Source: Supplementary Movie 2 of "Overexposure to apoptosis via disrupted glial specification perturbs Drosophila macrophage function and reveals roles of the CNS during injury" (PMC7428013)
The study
The authors use Drosophila embryos mutant for repo, which encodes a transcription factor used to specify most glia, to study macrophage behaviour and responses to injury. Repo is not expressed by macrophages.

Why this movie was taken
It compares calcium signalling in the epithelium of control and repo mutant embryos around laser wounding. Two stage 15 embryos are shown side by side: control on the left, repo mutant (repo03702) on the right. The ventral surface is imaged and wounded on the ventral midline with an ablation laser. The calcium sensor GCaMP6M is expressed ubiquitously (da-GAL4) and shown in greyscale; it is brighter when cytosolic calcium rises. Images are projections of superficial slices from spinning disk z-stacks. The first frame is labelled pre-wound; later times are printed in minutes, the last being 5.00 min. Dashed lines mark the embryo edges in the pre-wound frame and the wound edges in the 5 min frame. Scale bars 20 µm.

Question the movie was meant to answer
What does the epithelial calcium signal do before and after a laser wound, where and when, and how do control and repo mutant embryos compare?

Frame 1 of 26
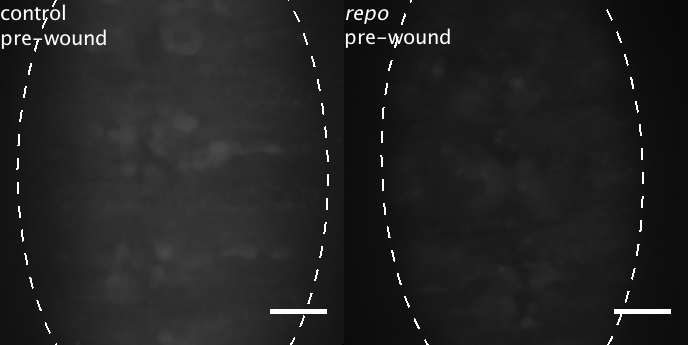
The epidermis of both embryos is at rest, keeping its cytosolic calcium low, so GCaMP6M is dim across the ventral surface with no bright patch; one resting image cannot show whether calcium fluctuates over time. At stage 15 this epidermis is a single sheet of joined cells. Beneath it lie macrophages and the ventral nerve cord, whose glia mostly depend on Repo. Resting cells generally pump calcium out or into the ER, leaving a steep gradient that a membrane tear can discharge within seconds.

The laser will break that barrier on the ventral midline. In other fly embryos, wounding sets off a calcium flash that travels through gap junctions and draws on both internal stores and outside calcium; it is needed for DUOX to release the hydrogen peroxide that helps draw macrophages (PMC3629559). The comparison therefore asks whether repo mutants still produce this early alarm, since a defect here could alter macrophage responses without any fault in the macrophages themselves.

Faint rounded cells cluster near the midline in both embryos, and in the control some form two transverse rows about 38 µm apart; these are probably cells at or just below the epidermis, but the ubiquitous sensor cannot identify them. The control is nearly twice as bright overall, which may reflect sensor level or imaging depth rather than higher resting calcium.

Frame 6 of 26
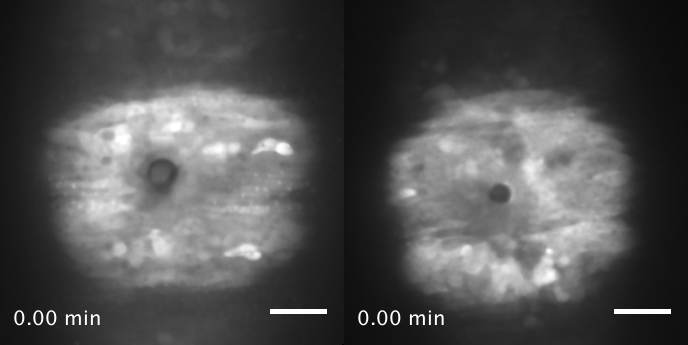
The epidermis in both embryos has answered the wound with a large rise in cytosolic calcium. By the first post-wound time point, GCaMP is bright across a broad patch reaching roughly 30 to 50 µm from the damage, many cells in every direction, while tissue further along the body axis stays near its resting level. Torn cells alone could not cover this area; calcium influx at the wound probably triggered store release and spread through gap junctions, although the spread itself occurred before this image.

A sharp, round dark core, about 8 to 11 µm across, marks where the laser struck; its crisp outline fits a laser-induced gas bubble better than the wound's own margin. The dimmer tissue around it may have lost or bleached its sensor, so weak signal there need not mean low calcium. In the control, the transverse rows seen earlier now contain some of the brightest cells, so the response probably includes cells just beneath the epidermis; in another embryo from this study, cells 10 to 20 µm deep also lit up in the first image after wounding.

The repo mutant's patch is similar in extent, though patchier, arguing against a gross failure to start the alarm.

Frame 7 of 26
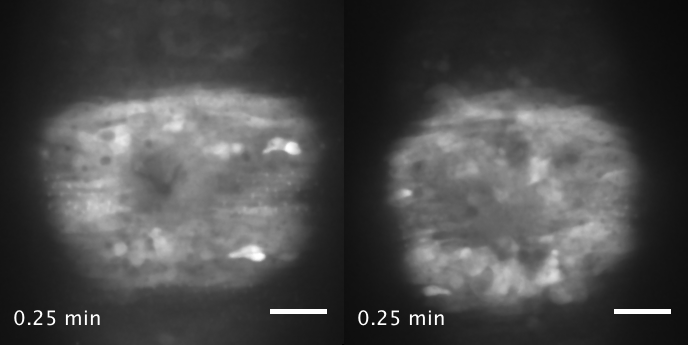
The epidermis in both embryos is holding its calcium response while the wound begins to gape. Fifteen seconds on, GCaMP has fallen by roughly 10 to 20% in and beside the damaged area in both genotypes; pumps probably now outpace influx and store release, though sensor loss or bleaching could contribute. The patch edges outward mainly at its lateral flanks, where the cells themselves have moved: epidermis lateral to the wound shifts up to about 3 µm away from it, on both sides and in both embryos, but 1 µm or less along the body axis. This looks like torn tissue pulling apart under tension, more than calcium reaching many new cells.

The sharp round core has vanished from both embryos, leaving a diffuse dim area. No epithelium closes a hole that fast, so it was probably a gas bubble that collapsed.

Single cells differ in timing: an elongated cell at the mutant patch's edge has newly brightened, either a late responder or a cell entering focus. The repo mutant still sustains a response of comparable reach.

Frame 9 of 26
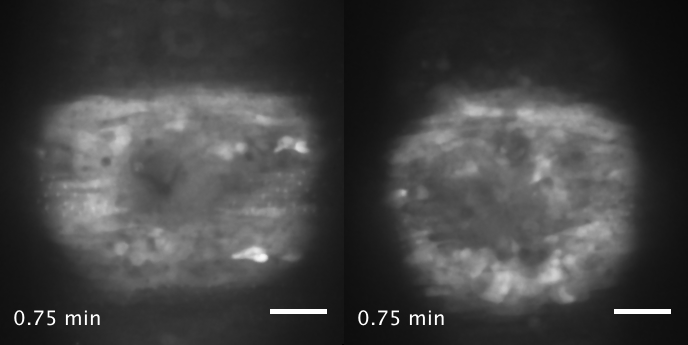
The epidermis is sustaining its calcium around wounds whose interiors are fading. Over 30 seconds the middle of the GCaMP patch loses about a fifth of its signal in both embryos. In the repo mutant the surround falls less than 10%, leaving a clearer ring of bright cells around a dim centre; the control falls by about 15% on the wound's two body-axis sides, so it stays more even. The fading interior need not be intact cells recovering: lysed cells leaking sensor, or bleaching, would look the same, and in other embryonic wounds distant cells return to rest first and margin cells last (PMC3629559).

The wounds keep gaping sideways, with lateral cells in both embryos sliding another 1 to 3 µm away, so the patch widens slightly without obvious new recruitment.

Single cells keep their own timing. The elongated cell at the mutant patch's edge fades almost completely, suggesting a brief spike, though it may have left focus. In the control, one tapered cell stays intensely bright; it could be a sensory neuron or macrophage.

The control's fine transverse rows of puncta, lying between the rows of larger rounded cells, are probably denticle-forming epidermal cells. The mutant's wave is still comparable in reach.

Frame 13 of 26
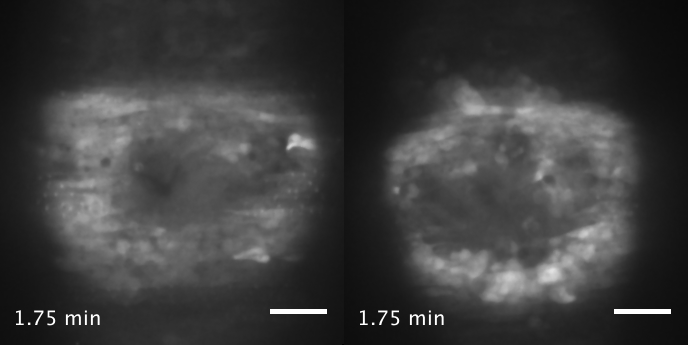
The epidermis in both embryos keeps calcium raised around a wound interior that goes on dimming. Over this minute GCaMP falls by roughly 10 to 20% across most of the control patch, while the mutant's surround barely changes on the wound's two body-axis sides, so its ring stands out more. These cells probably still receive some stimulus, through gap junctions or a signal diffusing from damaged cells, while the interior may be losing sensor. Lateral cells still move away from both wounds, by up to 4 µm.

The mutant's boundary is not fixed: beyond the original patch along the body axis, a cluster of cells brightens step by step. In pupal fly epithelium, a slower, uneven second wave follows diffusible wound ligands; something similar could act here. Deeper cells are an alternative: in another embryo from this study with normal Repo, a cluster near the wound lit up gradually over about the first minute at 10 to 20 µm depth but hardly at the surface. Tissue bulging into focus would also look alike.

The control's tapered cell now fades by about a third, while another very bright cell nearer the patch's lateral edge stays bright. The mutant's alarm is clearly sustained, but one embryo per genotype cannot show that it lasts longer.

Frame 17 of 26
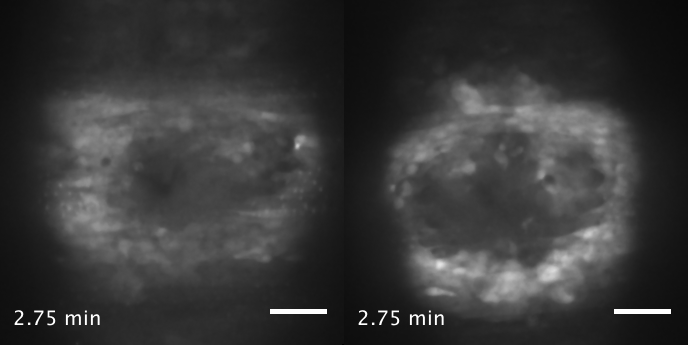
The epidermis in both embryos keeps calcium raised around the wound, but the control is dimming faster than the mutant. GCaMP drops by about 17% in the control cells bordering the wound and about 5% in the mutant's. The control's patch fades throughout rather than only at its rim, so cells across it are probably pumping calcium out together; its unwounded tissue also dims a little, so bleaching adds to the fade.

The inner border of the bright tissue stays almost fixed along the body axis in both embryos as its contrast sharpens. A recovery spreading outward through intact cells should move that border, so the dim area is more likely the wound itself, where lysed cells leak out their sensor. At one lateral end of the mutant wound, new dark gaps open.

Single cells still follow their own course. The control's tapered cell sinks toward its neighbours' level and its compact bright cell shrinks and dims. The elongated cell at the mutant's outer edge, which spiked just after wounding, lights up again and regains its first height. Its neighbours do not jump with it, so this is probably a second calcium transient; in other embryonic wounds about 40% of responding cells oscillate (PMC3629559). The mutant's outlying cluster brightens further without clearly spreading.

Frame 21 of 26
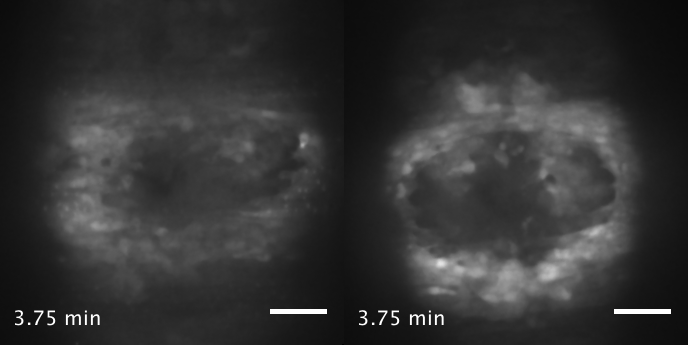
The epidermis in both embryos is slowly winding down its calcium response, and the wound margin is becoming distinct. In the control, GCaMP fades by about 15% beside the wound, best retained on one lateral side. The mutant's ring stays brighter and loses only about 5%, with the elongated cell at its edge also dimming slightly. Pumps are probably gaining on influx and release in both genotypes, with some bleaching possible.

Both wounds are still gaping sideways. At the two lateral ends of the mutant wound the dim area reaches further out and gains a sharp, scalloped border, and a similar ragged gap deepens at one lateral end of the control's. Cells beside these ends move outward by roughly 1 to 2 µm, so intact neighbours are probably being pulled back under tissue tension, though lysed cells losing their last sensor may sharpen the border. Neither wound is visibly closing.

The mutant's outlying cluster has stopped brightening. A darker gap makes it look like two groups, but the second has been raised since the first post-wound image, so this is not fresh recruitment. The mutant epidermis still sustains its alarm.

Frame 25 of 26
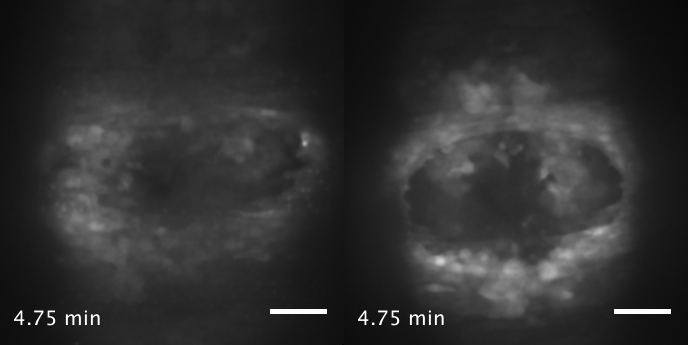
The epidermis in both embryos is still winding down its calcium response. GCaMP falls by roughly 5 to 15% around each wound over this minute, with no sign that the mutant now clears faster. Nearly five minutes after injury the mutant's surround remains at about two to three and a half times its pre-wound brightness. The control's stays nearly doubled on its lateral sides, but is only about a quarter above rest along the body axis. Bleaching exaggerates the control's fall, because its distant tissue is now about a fifth dimmer than before wounding. Along the body axis on one side of the mutant wound, margin cells hold their signal while cells further out dim, matching the far-to-near recovery seen in other embryonic wounds (PMC3629559).

The mutant's wound margin advances outward at its lateral ends by about 1 to 2 µm and becomes a smoother, more continuous border; lateral cells beside the control wound move about 1 µm. This favours intact cells pulling back under tissue tension, though damaged margin cells losing sensor could still contribute. Neither wound is closing; in other embryonic wounds, closure takes many minutes longer.

The mutant's outlying cluster dims slightly without adding cells. Bright fragments within its wound barely move, so they look more like remnants or underlying cells than migrating macrophages. The alarm is plainly present without Repo.

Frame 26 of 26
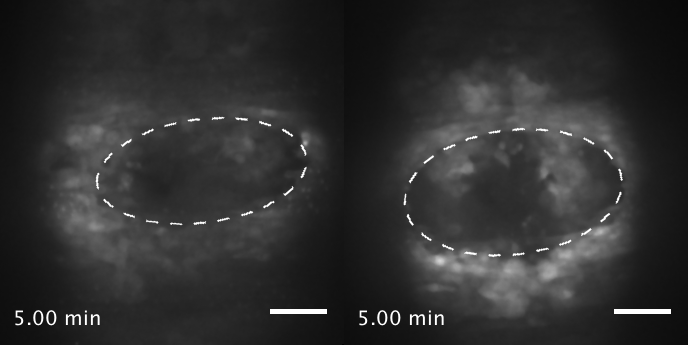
The epidermis in both embryos is still signalling at five minutes, but unequally: around the mutant wound GCaMP remains two to three and a half times its pre-wound level, while the control is nearly doubled on one lateral side and only modestly above rest along the body axis. Signal dims only slightly over these last 15 seconds. The authors' outline follows the inner border of the bright tissue, most clearly in the mutant, so the dim area is largely the wound itself, not simply intact cells that recovered first. The signal extends only about 8 to 25 µm beyond the final margin, probably a few cell rows.

The wounds are similar in length, about 75 µm, with the mutant's somewhat wider (44 against 36 µm), which could by itself contribute to its brighter ring. Hazy signal inside both outlines probably comes from debris or deeper tissue.

Without Repo, the epidermis still raises calcium promptly, locally and persistently. In this pair, a macrophage defect in mutants would be hard to blame on a missing calcium alarm, though later signals such as hydrogen peroxide are not measured here.

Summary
The embryonic epidermis uses cytosolic calcium as its first wound alarm. At rest (frame 1), cells in both embryos keep calcium low. By the first post-wound image (frame 6), GCaMP is bright across a patch many cells wide, while tissue further along the body axis stays near rest. In other fly embryos, the flash spreads through gap junctions and draws on internal stores and outside calcium (PMC3629559); here that spread was over before imaging resumed.

The patch, about 85 to 95 µm across the embryo and 75 µm along it by 0.25 min, then barely expands, and much of its sideways growth is tissue moving. In both embryos cells lateral to the wound slide away from it, by roughly 8 to 14 µm on one side and 3 to 9 µm on the other, mostly early, but much less along the body axis. The wound interior darkens, probably because lysed cells lose sensor, and surviving cells form the bright surround. Their signal fades slowly, probably through pumping plus some bleaching. One mutant cell at the patch edge fires twice, at about 0.25 and 3 min. Neither wound visibly closes.

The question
Partly answered. Before wounding, calcium is low in both embryos, though one still image cannot exclude fluctuations (frame 1). After wounding, both raise it by the first image, within a bounded region around the damage (frames 6 and 7), and keep it raised to 5 min (frames 13 to 26). The first detected response and its reach look alike. Decay differs in this pair: just outside the wound, the mutant keeps about half of its initial rise at 5 min, the control about 15%, near rest along the body axis. Bleaching exaggerates the control's fall, its resting brightness was nearly twice the mutant's, and the mutant wound is slightly wider. The movie clearly shows that the alarm can occur without Repo. One embryo per genotype cannot establish equal strength or a real difference in duration, and the initial spread is not captured.

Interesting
1. A mutant cell cluster beyond the initial patch along the body axis brightens from about 1 min, levels off near 3 min, then fades (frames 10 to 26). It may answer a diffusible wound ligand acting through Mthl10, which mediates calcium signalling around pupal wounds (PMC9117934). It may instead be deeper tissue: in another embryo with normal Repo, a late cluster lit up at 10 to 20 µm depth but hardly at the surface. Confidence is low. Test: full-depth imaging with a membrane marker, and knockdown of Mthl10.

2. Both wounds end about 1.8 to 2 times as long across the embryo as along it, and both gape sideways as cells at their lateral ends pull away (frames 6 to 25). Tension in the ventral epidermis may be greater across the embryo, or its laterally elongated cells may tear that way. The directional gaping is clear; its cause is not. Test: recoil after small junction cuts in each direction.

3. The control's two brightest cells lie about 38 µm apart along the body axis, in the same transverse rows as rounded cells already visible at rest (frames 1 and 7). They could be a segmentally repeated type with stronger calcium responses. Sensory neurons are plausible, since peripheral neurons beside a wound stay bright for minutes in the study's neuronal movie; glia, tendon cells and macrophages are not excluded. Confidence is low from two cells. Test: co-image GCaMP with markers of each type.

